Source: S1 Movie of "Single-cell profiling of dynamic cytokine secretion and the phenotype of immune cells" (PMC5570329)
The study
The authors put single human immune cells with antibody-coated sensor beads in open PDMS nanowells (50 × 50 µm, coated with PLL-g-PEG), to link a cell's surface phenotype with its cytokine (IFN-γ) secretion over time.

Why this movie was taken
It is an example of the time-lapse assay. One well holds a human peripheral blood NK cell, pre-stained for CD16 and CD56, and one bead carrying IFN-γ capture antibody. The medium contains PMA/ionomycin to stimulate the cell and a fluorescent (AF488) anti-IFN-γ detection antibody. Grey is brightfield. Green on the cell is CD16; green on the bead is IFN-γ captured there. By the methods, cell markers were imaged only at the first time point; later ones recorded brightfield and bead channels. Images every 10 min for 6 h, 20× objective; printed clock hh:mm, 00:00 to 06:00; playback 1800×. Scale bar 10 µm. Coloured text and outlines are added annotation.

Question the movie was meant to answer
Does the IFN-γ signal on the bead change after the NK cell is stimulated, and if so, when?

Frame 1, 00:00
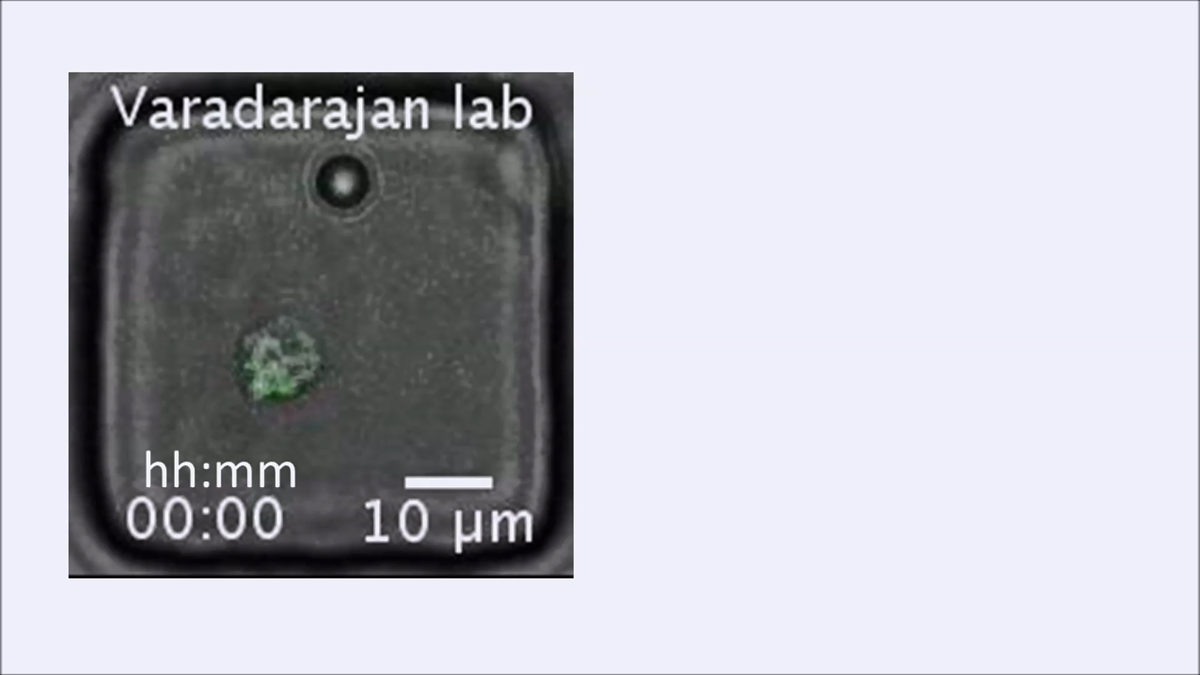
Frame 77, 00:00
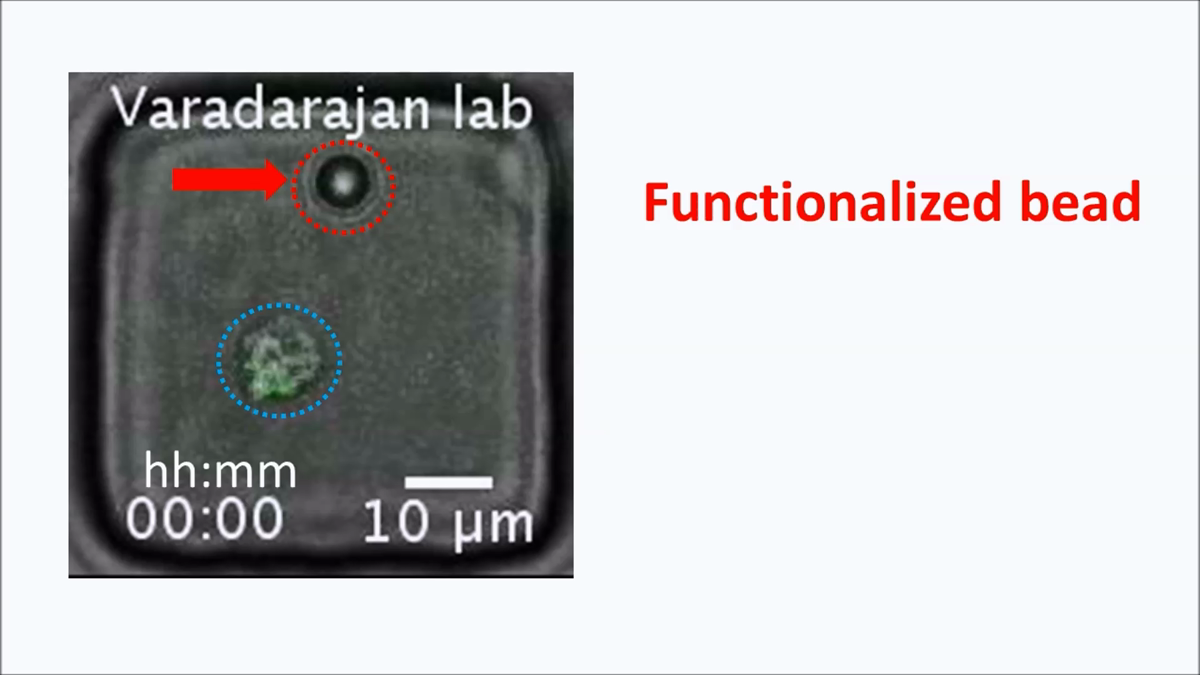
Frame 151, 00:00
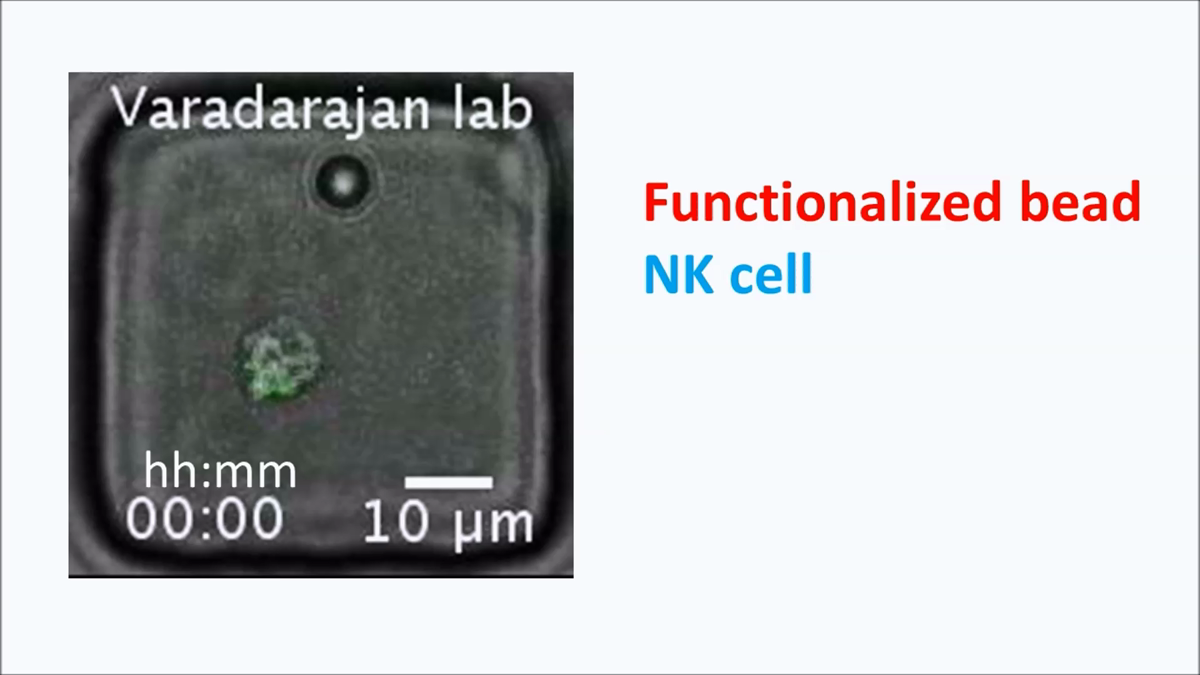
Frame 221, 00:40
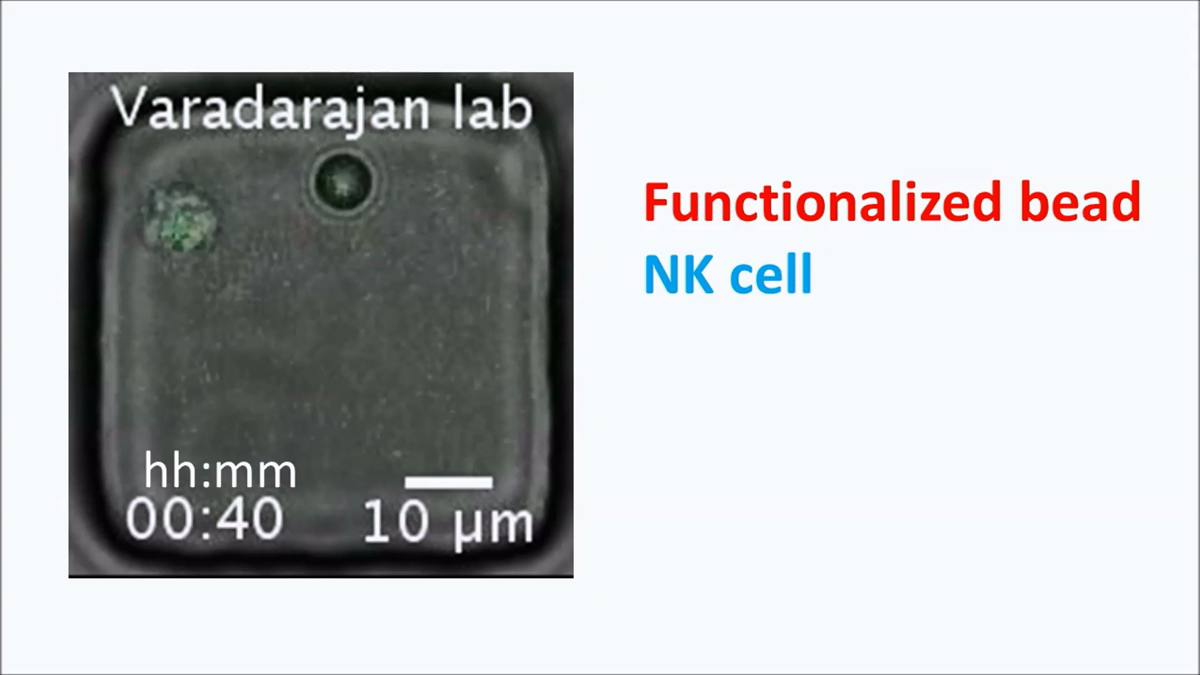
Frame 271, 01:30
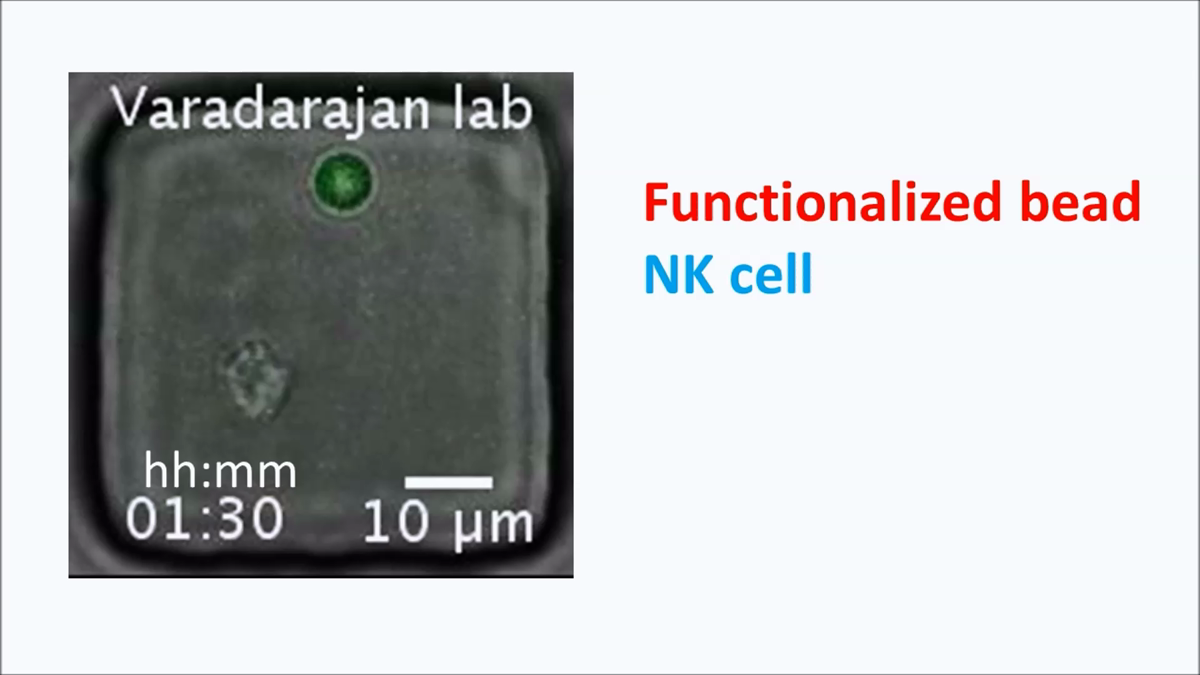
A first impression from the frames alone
CD16 label stays readable after the first time point and disappears as the bead starts to report IFN-γ. Seen: fluorescence on the cell, present at 00:00, is still there at 00:20, 00:30, 00:40 and 00:50. It falls sharply by 01:00 and is nearly gone by 01:10. The bead's first faint signal appears at about 00:40 and is clear by 01:00. By the methods, cell markers were imaged only at the start, so the bead channel is probably recording leftover CD16 label by chance. Known: PMA activates ADAM17, which cuts CD16 from NK cells. Inference: the movie may contain, for one cell, both the loss of a surface receptor and the onset of secretion, and the whole dataset could then give shedding time against secretion time cell by cell. The drop between 00:50 and 01:00 looks steeper than steady bleaching at one exposure per 10 min would give. Internalisation with quenching, antibody dissociation and focus change remain possible. Shed labelled CD16 could add slightly to the first bead signal, but the bead keeps rising for about three hours after the cell label has gone.

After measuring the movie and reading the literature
Green cell label fades as cytokine signal appears
In the one stimulated human natural killer cell shown, the green label that the authors call CD16 fades to roughly a tenth of its starting level within 70–110 minutes while interferon-gamma builds up on a nearby bead, but nothing in the movie can tell receptor shedding from dye bleaching.

CD16 is the Fc receptor that lets NK cells recognise antibody-coated targets, and activated NK cells are known to cut it off. The first reader proposed that this movie shows, in one cell, loss of CD16 label as IFN-gamma reaches the bead. The tests needed to name the cause (unstimulated label trace, ADAM17 inhibitor, separate dye, raw data, more wells) cannot be run here, and only one cell can be counted.

In that cell (1 of 1) the fading is real. Integrated green falls from 61 units to about 33 at 40-50 min, 14 at 60 and 0.5-13 at 70-110 min, against a background spread of 2-6. Brightfield texture does not fall with it. The fluorescence-only Fig 4B, apparently the same well, shows the same dimming by eye, so overlay bleed is not the cause.

Two parts of the description change. The label does not fully disappear: Fig 4B shows a faint cell to 210 min, and movie colour is above background again at 140-190 min. And the loss starts by 10-20 min, when the bead is at about 2% of its range; the bead is faintly visible in Fig 4B at 30 min and reaches half at 98 min in my fit, 90 in the authors' label. The two processes overlap; one cell cannot show a link.

Whether the loss is abrupt is undecided. An exponential (half-time 33 min, range 20-62) and a linear fall with a step at 55 min fit equally well; without the 30 min image, the step is better by 7 AICc, but both step and omission were chosen after seeing the data. A drop of that size somewhere is expected in 39-66% of simulated smooth decays.

PMA-driven shedding is the leading account, because PMA removes CD16 within tens of minutes unless the cleavage site is altered. PE bleaching at about 19% per time point is the main rival, and exposure is not reported. That CD16-PE leaks into the AF488 channel is inferred from the legend and Methods.

The paper prints the fading in Fig 4B without comment and does not mention shedding. CD16 loss on activation is established in bulk; what is left is one unreported trace carrying both readouts, with no same-cell timing found in limited searches. Practically, the unstimulated stained arrays that the authors imaged for 6 h could decide between shedding and bleaching. Their conclusions are not threatened, because phenotype was scored at the first time point.

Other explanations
1. Photobleaching of PE. For: immediate onset; exponential fits all points as well as any shape tried; PE is bleach-prone (established knowledge); exposure not given. Against: needs about 19% loss per time point; label hardly changes between 40 and 50 min (-6%) and then falls 55% and 71% per step. About 0.27 as main cause.
2. Internalisation with quenching, or antibody dissociation. For: patchy, polarised label in the first hour; in monocytes pre-labelling kept somewhat more CD16 signal than post-labelling. Against: endocytosed label usually stays countable, and 3G8 leaving in minutes is unexpected (established knowledge). About 0.1.
3. Focus, rendering, codec. For: low-level colour is coarsely blocked and the 30 min image differs in brightfield. Against: Fig 4B, by eye, shows the cell bright at 0-60 min and faint from 90 min. Can explain apparent disappearance and single-step jumps; about 0.07 for the decline.
4. Cell green is detection antibody on the cell or autofluorescence rather than CD16. Legend says CD16; could explain the late residue. About 0.06.
5. Shed label makes the bead signal. The bead keeps rising long after the label is nearly gone, and no capture route is described. Very unlikely.

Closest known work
Nearest, opened in passages: PMC6122987. Same: PMA/ionomycin lowers NK CD16 unless uncleavable; live NK imaging in 50 x 50 um wells; TAPI-0 raises IFN-gamma. Differs: CD16 loss by flow cytometry; no per-cell timing of CD16 loss against IFN-gamma in the passages read.
PMC4376770 (passages): CD16 cleavage sites; PMA 30 min on NK92. Differs: populations, no secretion timing.
PMC8008054 (passages): CD16 loss and degranulation inversely correlated across samples, 'both happen concurrently'; IFN-gamma by ELISA. Differs: opsonised targets, end points.
PMC13710362 (passages): monocyte CD16 lost at 37 C without stimulus, also in pre-labelled cells. Differs: monocytes.
Not opened: PMC10258201, PMC12901421, PMC8339566.
Left as new: only that both readouts sit in one image series for one cell. No search hit paired them in the same living cell, in a search limited to open titles and abstracts.

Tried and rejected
First cell finder locked onto printed text with a wrong bead position; discarded. Second was off-centre at some points and was replaced. My first conclusion that an abrupt loss is disfavoured was too strong: it compared only exponential and sigmoid; a step at 55 min ties on all points and wins when the 30 min image is left out, so abruptness is now undecided. My first statement that label loss precedes any bead signal is narrowed: Fig 4B shows the bead faintly at 30 min. Late colour at 140-190 min and after 270 min, above the null and against complete loss, is not interpreted as label return because colour is compressed and some points lie beside the bead. Fig 4B could be judged only by eye. Shed label as source of the bead signal: rejected.

